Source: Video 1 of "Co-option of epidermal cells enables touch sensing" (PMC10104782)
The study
The authors film the dorsal abdominal epidermis of living Drosophila pupae to examine how mechanosensory bristles differentiate and how they relate to the epidermal cells around them. Each bristle comes from one precursor and has four lineage-related cells: Shaft, Socket, neuron and sheath.

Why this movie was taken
It is part of the basic description of unperturbed bristle differentiation, after the bristle lineage divisions. Magenta is neur>RFP, a nuclear reporter (H2B::RFP) driven by neur-GAL4, used as a bristle-lineage marker. Green is Diap1-GFP, a reporter made from an enhancer of the Diap1 gene, which labels epidermal nuclei. Layout, judged from the frames: merge (left), magenta alone (middle), green alone (right). The arrowhead marks one epidermal cell beside the bristle that the authors follow. Live confocal stacks shown as maximum projections; the methods give 5 min between time points. No clock is visible in the two frames seen, and the exact start and end times are not stated. Scale bar probably 5 µm (from the matching figure).

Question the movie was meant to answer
How do the levels of the two reporters behave over time in the arrowed cell, compared with its epidermal neighbours and the bristle cells?

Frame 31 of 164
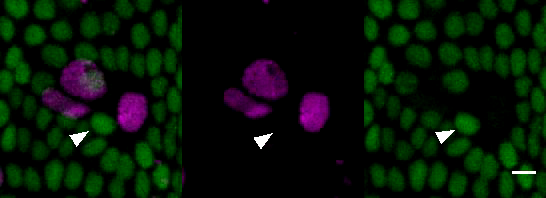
The dorsal abdominal epidermis is a single-layered sheet that will secrete the adult cuticle, and set into it is a touch organ built by one precursor's descendants. In such organs the Shaft makes the hair, the Socket forms its base, the neuron converts deflection into electrical signals, and the sheath wraps the dendrite. The film's title card calls this "F-Cell Specification", from 36 to 55 h after puparium formation; spread over its distinct images, that is about 10 minutes per time point rather than the 5 in the methods. It asks whether the arrowed epidermal neighbour keeps an ordinary epidermal state or diverges, using neur>RFP for bristle-lineage expression and Diap1-GFP for enhancer activity. In other work Diap1 blocks caspases and its transcription responds to Yorkie, the Hippo pathway effector.

The lineage divisions are over and differentiation is under way. Two neur>RFP nuclei are much larger than epidermal ones, as expected of endoreplicating Shaft and Socket cells. The larger, beside the small pair, is probably the Shaft's and the isolated one the Socket's, because Shaft cells undergo more rounds of endoreplication (PMC3368872) and the same study's 3D reconstruction places the Shaft next to neuron and sheath. The smaller, elongated signal is probably neuron and sheath, touching in projection. These cells show little Diap1-GFP; the round patch over one large nucleus is probably an epidermal nucleus at another depth.

The arrowed cell sits against the cluster. It has no detectable neur>RFP, but its Diap1-GFP is already about one and a half times the typical epidermal level, above every nucleus near it.

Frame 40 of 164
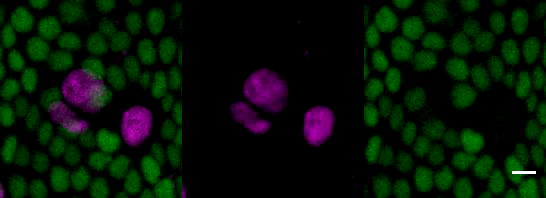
The arrowed cell holds its state through these roughly 40 minutes; the opening image is held, so only four new time points pass. Still wedged between the neuron–sheath pair and the more isolated large nucleus, probably the Socket's, it shows no detectable neur>RFP, and its Diap1-GFP stays at about one and a half times the typical epidermal level. Because that difference persists, it is probably a real difference in reporter level rather than flicker, although a stable GFP would also hide a recent change in enhancer activity. The RFP has to accumulate through GAL4, so weak or very recent neur activation could still be invisible.

The bristle cells keep strong neur>RFP and little Diap1-GFP. The Diap1-GFP nucleus overlapping one large nucleus has shifted outward and now projects past its edge, which supports its being a separate epidermal nucleus at another depth. The elongated RFP signal is still two-lobed, fitting two nuclei, probably neuron and sheath. The nucleus-poor zone around the isolated large nucleus is probably filled by bulky bristle-cell cytoplasm.

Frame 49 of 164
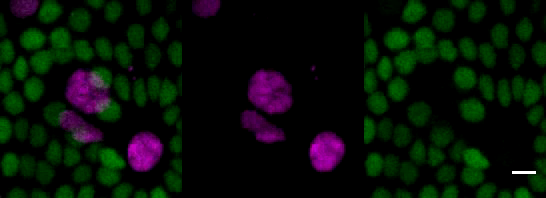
The bristle organ is rearranging within the sheet while its reporter identities stay fixed. Over these roughly 90 minutes the two large nuclei, probably Shaft and Socket, move about 4 µm further apart, though not steadily: the isolated one swings back and forth by 2–4 µm between time points. Relative to the epidermis most of the shift is the isolated nucleus's own, with a smaller opposite move by the other. Growth of the Shaft and Socket cell bodies could drive this, but with only nuclei labelled I can't separate cell growth from nuclear movement inside a cell. The Shaft nucleus has widened slightly, fitting continued endoreplication. Epidermal nuclei beside the nucleus-poor zone now form a row of narrow, parallel ovals, suggesting these cells are packed or squeezed around bristle-cell cytoplasm.

The arrowed cell, followed by continuity because no arrowhead shows here, stays next to the isolated nucleus. Its nucleus changes from rounded to tapered toward that neighbour, probably from local crowding. It still has no detectable neur>RFP, and its Diap1-GFP remains brighter than its immediate neighbours', so it still looks epidermal apart from that raised level.

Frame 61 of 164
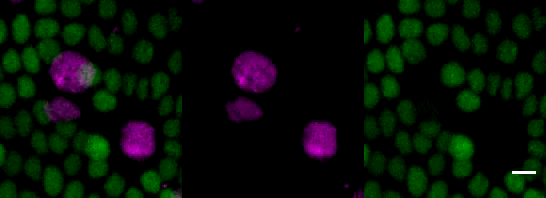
The bristle's inner cells are shifting in depth while the outer pair keeps separating. The small neur>RFP pair resolves into two nuclei, probably neuron and sheath: a rounded one and a thin, brighter one. Within about two time points the thin one disappears as a separate signal, and no distinct second nucleus is clear again by the end of these roughly 2 hours. That is too abrupt for H2B::RFP decay, and no fragments suggest death, so it probably moved below the imaged depth or behind its partner, as the organ takes on its layered form.

The two large nuclei move another 2–3 µm apart, fitting continued Shaft and Socket growth. The isolated one alternates between narrow and broad, so the rounding I noted earlier was not a lasting trend.

The arrowed cell, again followed by continuity, begins to pull away from the epidermis. Its Diap1-GFP rises while other epidermal nuclei dim slightly, taking it from less than twice to more than twice their typical level, still with no detectable neur>RFP. Its nucleus rounds up as a small gap opens to the isolated nucleus, consistent with its taper reflecting local crowding.

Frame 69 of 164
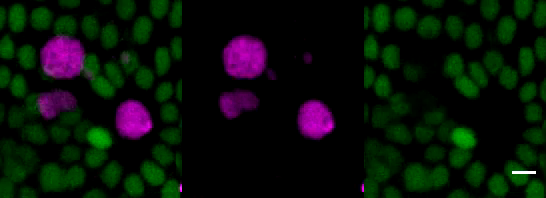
The arrowed cell keeps diverging from its epidermal neighbours, but only in the Diap1 reporter. Early in these roughly 80 minutes every nucleus brightens in a single step, in both reporters, which is an imaging change rather than biology. After that step the arrowed nucleus alone keeps rising in Diap1-GFP, by about another tenth, while the epidermis stays level, and it is now much the brightest Diap1-GFP nucleus in view. Its nucleus isn't shrinking to match, so a more active Diap1 enhancer, possibly through Yorkie, fits better than GFP being concentrated. It still has no detectable neur>RFP. It touches and leaves the isolated bristle nucleus repeatedly in projection, so that overlap is not an event.

The separation of the two large nuclei shows no further net gain, fluctuating around 17–20 µm, so the outer cells' rearrangement is slowing for now. The epidermal nucleus that overlapped one of them has slid off, further support for its lying at another depth. The remaining small neur>RFP signal is notched again, perhaps from its hidden partner. Tiny RFP bodies nearby shift from one time point to the next; they are too small to be epidermal nuclei gaining neur expression, and may be carried by roaming blood cells.

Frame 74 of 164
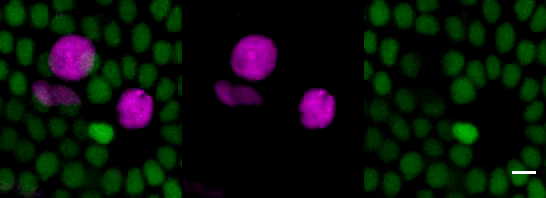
The two large bristle nuclei, probably those of Shaft and Socket, have begun drawing back together: over these roughly 50 minutes their separation falls from about 20 to 17 µm, mostly in a single time step when the isolated one shifts toward its partner and narrows. Neither nucleus shrinks steadily, so the earlier separation should not be read simply as cell growth; these nuclei are probably also being moved inside their cells, perhaps by the cytoskeleton. The nucleus-poor zone persists beside the isolated nucleus, consistent with cytoplasm staying there while the nucleus moves.

The arrowed cell's Diap1-GFP climbs a little further, to about two and a half times the typical epidermal level, and it still has no detectable neur>RFP. Its nucleus turns rounder, then oval again, without the signal following its shape, which again argues against compaction as the source.

The small neur>RFP signal stretches into a tapering form, probably as neuron and sheath shift in projection. The tiny RFP bodies vanish within one or two time points, supporting mobile material rather than new neur expression.

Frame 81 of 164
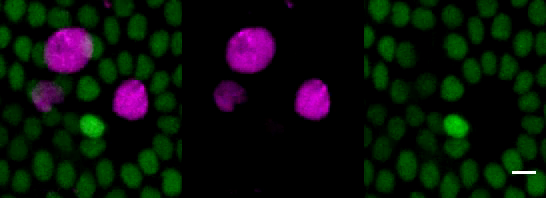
The arrowed cell shows its first neur>RFP, near 43 h after puparium formation if the film's 36–55 h are evenly spread. A very faint, diffuse RFP patch appears over its nucleus early in these roughly 70 minutes and is there at every later time point, about doubling by the end, while epidermal neighbours show no comparable patch. Its Diap1-GFP rises only slightly meanwhile, so GFP spillover is a less likely source, and persistence over several time points makes stray material less likely too. The onset is only when the signal clears the display's dark floor. Its Diap1-GFP is already more than two and a half times the epidermal level, so neur expression adds to its epidermal reporter state, not replaces it.

The two large bristle nuclei stop approaching and hold at about 15–17 µm. The one next to the small pair, probably the Shaft's, is widening. The isolated one swings into contact with the arrowed nucleus, recoils by the next time point, and keeps changing outline, supporting movement by forces inside or around its cell rather than growth.

The small neur>RFP signal shortens from a taper to a compact, notched form, probably as neuron and sheath nuclei stack in depth.

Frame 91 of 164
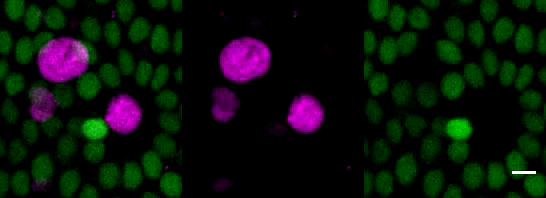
The arrowed epidermal cell has switched on neur-GAL4 weakly, adding a bristle-lineage reporter to its raised Diap1-GFP. Its neur>RFP stays centred on the nucleus as that nucleus moves and roughly triples over the interval. Passing debris is therefore unlikely, and touching the isolated nucleus isn't the source, because the signal was there while a gap separated them. RFP remains far below bristle-cell levels, and GAL4 delay means activation probably began earlier. The lineage divisions are over and the cell began with an epidermal profile, so this looks like late induction, perhaps by adjacent bristle cells, though nothing here shows such a signal.

A separate RFP patch appears abruptly near a distant epidermal nucleus and needs the same persistence test.

The film holds one time point while the arrowhead is shown, so only about 50 minutes passed. The large nuclei remain about 16–17 µm apart; the isolated one broadens, rounds up and touches the arrowed nucleus again.

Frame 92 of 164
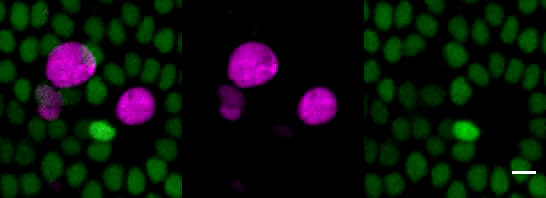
The isolated large bristle nucleus, probably the Socket's, has been pulled or pushed off the arrowed cell in a single time step of about 10 minutes. Relative to the surrounding epidermis, after allowing for a shared drift of the field, it moves about 2.5 µm while keeping nearly the same size. The nucleus-poor zone stays in place, so the nucleus is probably being repositioned within a large cell body rather than carried by growth. Its distance to the other large nucleus falls only to about 16 µm.

This separation tests the arrowed cell's new signal. The faint neur>RFP stays with its nucleus although a clear gap now lies between the two, supporting weak expression in the cell itself. It isn't measurably brighter in this one step, and Diap1-GFP remains far above its neighbours'. Its nucleus becomes more oval, probably as local contact is released.

The distant RFP patch fades, shifts relative to the nearest epidermal nucleus and fits none, so it's probably mobile material. The neuron–sheath signal is more clearly two-lobed.

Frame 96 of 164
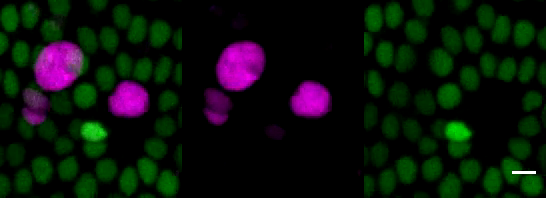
The arrowed cell now has both reporters on, and neur>RFP is still building. Over these roughly 40 minutes the RFP is present at every time point, centred on its nucleus and moving with it, and it strengthens by about a quarter while Diap1-GFP stays far above its neighbours'. The isolated large bristle nucleus moves about 1 µm further away meanwhile, so overlapping light from the bristle nucleus can't explain the rise. The cell still looks epidermal in nuclear size, and its RFP is well below bristle-cell levels.

The large nuclei stay about 16 µm apart while the isolated one shifts relative to its partner and changes outline at nearly every step, probably as cytoskeletal forces jostle it within its cell. An epidermal nucleus again overlaps more of the other large nucleus, so its earlier sliding off was reversible. The neuron–sheath pair remains two-lobed, one lobe brighter.

The stray RFP near the lower epidermis is gone by the next time point, and other faint bodies appear elsewhere, none of them shown to be nuclear.

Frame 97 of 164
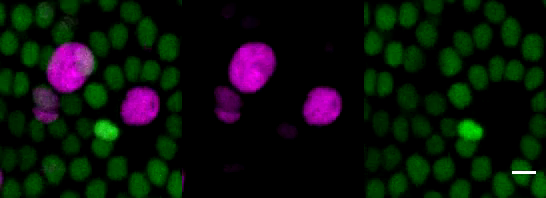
The arrowed cell keeps both reporters on through this single step of about 10 minutes, a small but useful test of whether the neur>RFP is its own. The whole field slides by about 2 µm, and the faint RFP moves with its nucleus without clearly brightening, while Diap1-GFP stays far above its neighbours'. Relative to the epidermis, the isolated large bristle nucleus swings about 1 µm back toward the arrowed nucleus and becomes narrower. A gap remains and the RFP does not visibly change, again arguing against spillover. The reversal fits back-and-forth movement inside its cell; the large nuclei stay about 16–17 µm apart.

The brighter neuron–sheath lobe flattens into a band against its dimmer partner, probably through a change in tilt or overlap.

Two faint RFP patches near distant epidermal nuclei also moved with the tissue this time, one partly overlapping a nucleus. They could be material lodged there or weak expression; two time points can't decide. Another patch has newly appeared over the lower epidermis.

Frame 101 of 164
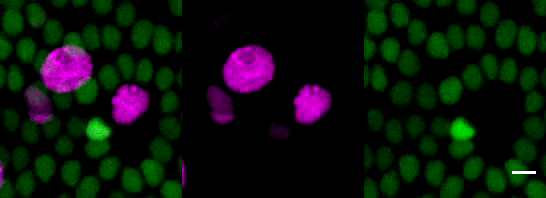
The arrowed cell's neur>RFP keeps building slowly through a useful natural test. In the first time step the isolated large bristle nucleus swings about 1.5 µm into contact with it, and by the next time point it has backed away, yet the RFP jumps or dims with neither step. Over the whole 40 minutes or so it gains about a fifth instead, as expected of RFP accumulating in the cell's own nucleus. Its nucleus tapers toward its neighbour at contact and is rounder later, probably from passing mechanical load, while Diap1-GFP stays far above its neighbours'.

The large nuclei end about 15 µm apart, within their recent fluctuation. The one nearest neuron and sheath, probably the Shaft's, rounds up and shows an RFP-poor pit in the last two time points, either a nucleolus-like region excluding H2B or a surface dent. The isolated one's upper edge looks ragged only at the end, possibly from movement during the scan.

Of the distant RFP patches, one of the pair vanishes and the other fades, so lodged or mobile material now seems likelier than weak expression.

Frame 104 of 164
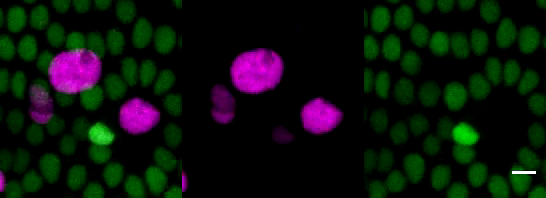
The isolated large bristle nucleus, probably the Socket's, has swung again, this time deeper into the nucleus-poor zone. Most of the move, about 1.5 µm, falls in the last time step, as it changes from an oblique oval to a rounder shape with a blunt point. The large nuclei are about 16 µm apart again, which fits reversible repositioning within the cell. Its ragged edge recurred before smoothing, so a single scan artefact is less likely and brief surface folding is possible.

The other large nucleus keeps its RFP-poor pit, which shifts steadily along the upper edge. A nucleolus-like region carried by nuclear rotation, or a travelling dent from an overlying structure, could explain this.

The arrowed cell's neur>RFP strengthens further, by roughly a fifth over these 30 minutes or so, while its Diap1-GFP holds level. One reporter rising without the other argues that the RFP is not GFP light leaking across. It also rises while the bristle nucleus beside it moves. The remaining distant RFP patch has gone, favouring mobile material.

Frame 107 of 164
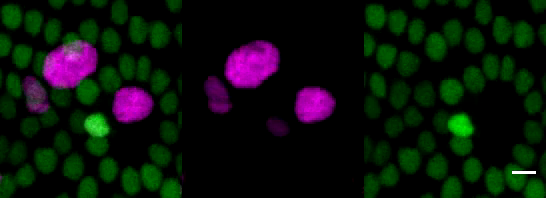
The large bristle nucleus beside the neuron–sheath pair, probably the Shaft's, is partly overlapped by an epidermal nucleus at its upper edge. Over these roughly 30 minutes the place of its RFP-poor pit becomes a broader notch that by the last two time points coincides with that Diap1-GFP nucleus, while the bristle nucleus turns into a more oblique oval. The epidermal nucleus could be denting it, but overlap in a projection doesn't show contact, so a nucleolus-like region remains as likely.

The isolated bristle nucleus again shifts, by 1–2 µm, and loses its blunt point. The large nuclei fluctuate between about 15 and 16 µm apart, so their spacing has no clear trend.

The neuron–sheath pair shows a sharp cleft, then merges into one tapering outline by the next time point, probably through changing overlap.

The arrowed cell's neur>RFP creeps up a little more while its high Diap1-GFP stays level and its nucleus becomes less tapered.

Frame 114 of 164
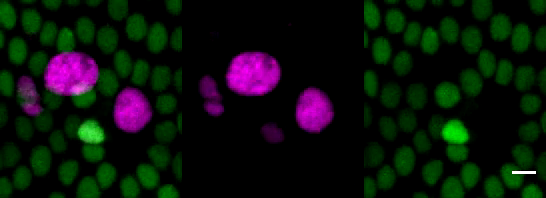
The large bristle nucleus beside the neuron–sheath pair, probably the Shaft's, also repositions in a quick step. Most of its roughly 1.5–2 µm move past the epidermal nuclei falls in one time step late in these 70 minutes or so: it slides off the epidermal nucleus on one side and over another on the side facing the arrowed cell. The isolated large nucleus keeps shifting and changing outline, leaving the two about 15 µm apart. Both are therefore probably moved by forces within or around their cells.

The RFP-poor pit stays at the nuclear edge after the epidermal nucleus has left, so that nucleus probably isn't denting it. A nucleolus-like region, or a dent from an unlabelled structure, fits better.

The neuron–sheath pair again separates into two lobes, ending with a clear cleft.

The arrowed cell is still accumulating neur>RFP, up by about a fifth over the interval, though well below the two large bristle nuclei. Its Diap1-GFP edges up too, to about three times the typical epidermal level.

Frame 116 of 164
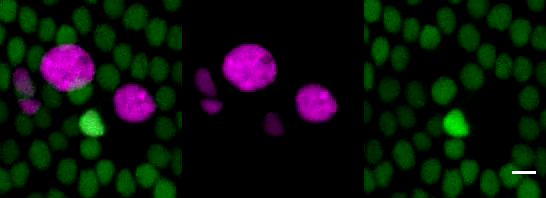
The arrowed cell stays in its two-reporter state over these roughly 20 minutes, and its neur>RFP, still centred on the nucleus, rises slightly again rather than fading. Diap1-GFP stays at about three times the typical epidermal level, even as the nucleus changes from a broad oval to a narrower, tapered form.

The bristle nuclei keep deforming with little net travel. The isolated large nucleus rounds up and then lengthens along a new axis, probably by turning or being squeezed within its cell. Its partner also becomes rounder, and their spacing stays around 15–16 µm. The partner's RFP-poor pit now looks enclosed by an RFP rim, favouring a nucleolus-like region over an edge dent, although an overlying indentation remains possible.

The neuron–sheath lobes draw apart by about 1 µm, making it easier to distinguish two nuclei.

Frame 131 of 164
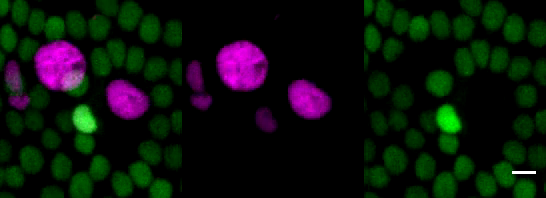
The arrowed cell remains in its two-reporter state. Diap1-GFP climbs to about three and a half times the typical epidermal level, and nucleus-centred neur>RFP gains only slightly, a slower rise than before. The isolated large bristle nucleus looks modestly dimmer in RFP, perhaps because it lies deeper, yet the arrowed nucleus doesn't dim with it, again arguing against spillover. Part of the interval is a held image, so about 100 minutes passed.

A very faint Diap1-GFP haze now extends from the arrowed nucleus into the gap between the two large bristle nuclei, with none on the far side of the nucleus-poor zone. It is probably the cell's own cytoplasm, made visible by its high GFP, reaching along the bristle cells.

The bristle's surroundings are still being reshaped. Early on, an epidermal nucleus between the two large bristle nuclei retreats by nearly 2 µm and stays there, extending the nucleus-poor zone. Bristle-cell bodies are probably pushing in, though membranes aren't labelled.

The large nuclei remain about 15–16 µm apart. The isolated one rounds up, then lengthens along one diagonal and finally nearly the opposite one. Its partner's RFP-poor pit travels around to the edge, beside the overlapping epidermal nucleus, so the enclosed rim I described isn't consistent; a turning nucleolus-like region or a dent remains possible.

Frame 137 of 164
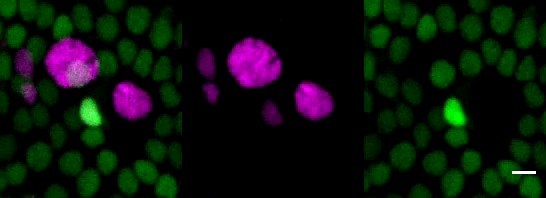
The large bristle nucleus beside the small pair, probably the Shaft's, is riding over an epidermal nucleus, so the bristle organ and epidermis are still shifting past each other at different depths. The epidermal nucleus first shows past its edge, then, mostly in the last few time points of this roughly one-hour interval, disappears fully behind or beneath it. This is a relative slide of about 1–2 µm, mostly by the bristle nucleus. The RFP-poor pit stays near the nuclear edge instead of following the epidermal nucleus, again favouring a nucleolus-like region or unrelated dent.

The isolated nucleus turns rounder and oblique by turns, leaving the pair about 15 µm apart. The probable neuron and sheath nuclei now separate completely, and the lower one swings from transverse to lengthwise, so two cells are clear.

The arrowed cell's neur>RFP takes another modest step up, by about a fifth, while the large bristle nuclei dim slightly, and it now reaches nearly half their level; neighbouring epidermal nuclei still show none. Its Diap1-GFP is close to the top of the display range, so further gains there would be hidden. Its nucleus narrows and tapers, without either reporter simply following its shape.

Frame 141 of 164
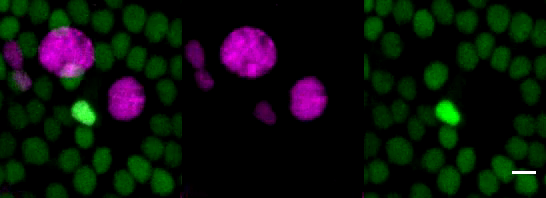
The bristle's slide over the epidermis has reversed. The large nucleus nearer the probable neuron and sheath, probably the Shaft's, shifts about 1.5–2 µm relative to the surrounding epidermis over these roughly 40 minutes, uncovering part of the epidermal nucleus it had hidden and overlapping another on its far side. The small pair shifts the same way by a similar amount, while the isolated large nucleus barely travels in net terms. These bristle cells are therefore probably being pulled or pushed together, a better fit than one nucleus wandering alone. The large nuclei end nearly 16 µm apart, and the small pair touches again.

The arrowed nucleus instead keeps pace with the epidermal nuclei next to it, suggesting it still sits in the epidermal sheet. It shortens into a tilted oval. Its neur>RFP has levelled off, and its Diap1-GFP is almost at the display limit. The faint GFP haze in the gap between it and the large bristle nuclei has grown stronger; it joins the arrowed nucleus and runs several micrometres along the edge of the nucleus-poor zone. It is probably this cell's cytoplasm extending along the organ, though without a membrane label its outline can't be drawn.

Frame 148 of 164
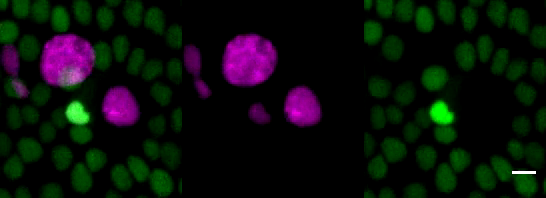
The arrowed nucleus is being indented, probably because something in the bristle organ presses on it or because the cell is bending around it. Its side toward the isolated large nucleus is at first flat, then becomes a clear notch in the last two time points. Both reporters show the same bean shape, so the nucleus itself is deformed. No labelled nucleus touches the notch, pointing to an unlabelled cell body or cytoskeletal structure. The faint Diap1-GFP haze on this side strengthens again over these roughly 70 minutes, making a cytoplasmic extension along the bristle cells likelier, though its outline is unseen. Diap1-GFP in the nucleus has reached the display limit, so its true level is hidden, and neur>RFP stays on its plateau at about half the level of the large nuclei.

The bristle cells slide back about 1–2 µm past the epidermal nuclei, re-covering most of the one uncovered last time and leaving the one on the far side. The neuron–sheath pair and now the isolated nucleus shift the same way, strengthening the case for movement as a unit. The large nuclei stay about 15 µm apart. The RFP-poor pit persists after the far-side overlap ends, so that epidermal nucleus isn't causing it.

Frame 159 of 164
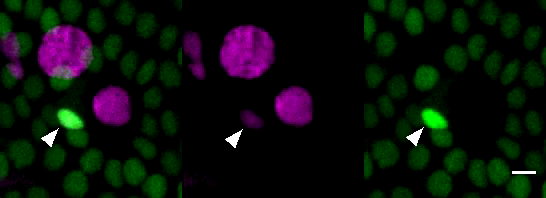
The arrowed nucleus has been released from its indentation. The notch does not hold steadily: it fades and returns through several changes of shape over the first hour or so, then shallows, leaving a smooth, tilted oval by the end of these roughly 100 minutes. The deformation was therefore reversible, probably a fluctuating load from an unlabelled cell body or the cytoskeleton. The faint Diap1-GFP haze stays in the gap without the notch, fitting a lasting extension of the cell. Diap1-GFP remains at the display limit, more than four times the typical epidermal level, and nucleus-centred neur>RFP holds its plateau even as the large bristle nuclei dim by about a tenth, so both reporters outlast the deformation.

The bristle's slide over the epidermis reverses again, in stages rather than one jump. The large nucleus nearest the probable neuron and sheath, probably the Shaft's, moves about 2 µm, partly uncovering one epidermal nucleus and again overlapping the far-side one. The small pair moves the same way, but the isolated nucleus barely travels as it deforms and rounds up. That weakens my claim that all move as a unit: coupling seems strongest among the first three. The large nuclei remain about 15 µm apart, though they dip to about 13 µm midway.

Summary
A touch organ built by one precursor's descendants differentiates within the abdominal epidermis while an adjacent epidermal cell changes state. The title card, "F-Cell Specification Dynamics", dates the film 36–55 h after puparium formation. With 113 distinct time points (other frames are held), that is about 10 minutes each; the methods' 5 minutes would halve every duration here.

The bristle cells keep strong neur>RFP. The two large nuclei, probably Shaft and Socket, spread from about 12 to 20 µm apart over roughly the first 4 hours, then settle near 15–16 µm while repeatedly shifting and deforming. The larger, probably the Shaft's, grows from about 8 to 11 µm across, roughly doubling in area, fitting continued endoreplication; the other grows less. The smaller pair, probably neuron and sheath, shifts in depth and separates into two nuclei.

The arrowed cell starts with Diap1-GFP about 1.5 times the typical epidermal level, is more than twice that level by about 4 hours (frame 61), and exceeds four times at the end, where the display saturates. Neur>RFP appears around frame 76, between 6 and 7 hours in, and climbs for about 8 hours before levelling off. Late on, its nucleus is indented on and off for about an hour, then recovers.

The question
The movie answers clearly in direction. The arrowed cell gains both reporters. Diap1-GFP rises well above that of its epidermal neighbours, which do not brighten beyond one imaging step and end slightly dimmer (frames 31, 74, 159). Neur>RFP goes from undetectable (31, 74) to faint (81), then rises steadily (97, 116, 137) to a plateau at about half the display level of the large bristle nuclei (141–159); no neighbour gains it persistently. Bristle cells show the opposite balance: strong neur>RFP and little Diap1-GFP beyond overlapping epidermal nuclei. The RFP follows the arrowed nucleus across gaps, and it rises while GFP is flat (frames 101–107), arguing against spillover. Its nucleus does not shrink as GFP doubles, so concentration is not the cause. This suggests an epidermal cell acquiring a partly bristle-like state. This movie doesn't test induction and shows one cell. In the study's ablation film (Video 2), after the equivalent cell is killed another epidermal nucleus beside the bristle becomes brighter in Diap1-GFP and gains weak neur>RFP, which fits a signal from the bristle.

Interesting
First, Diap1-GFP rises before neur>RFP becomes visible. Yorkie activity or another early input might precede neur activation, but GAL4 delay and the display's dark floor could create this order. I am fairly sure of the sequence of signals, not of transcription. Live MS2 reporters for both genes would test it; ablating Shaft or Socket beforehand would test induction.

Second, a faint Diap1-GFP haze grows out of the arrowed cell, from about frame 116 onward, along the gap between the large bristle nuclei, and its nucleus is temporarily indented on the bristle side. The cell is probably extending along a bristle cell. Confidence is moderate: the study's later film of a labelled F-Cell (Video 3, 54–70 h) shows such a cell closing into a ring, and its reconstruction from electron microscopy places the F-Cell against Shaft and Socket. A membrane marker in this cell during these hours would show when wrapping starts.

Third, the large bristle nuclei jump by 1.5–3 µm and reverse, and the larger one often moves with the small pair. Cytoskeletal forces or organ-level pulling could do this. I am confident of the movements, not the cause. Imaging membranes, actin and microtubules, then disrupting LINC complexes, would separate nuclear from whole-cell movement.

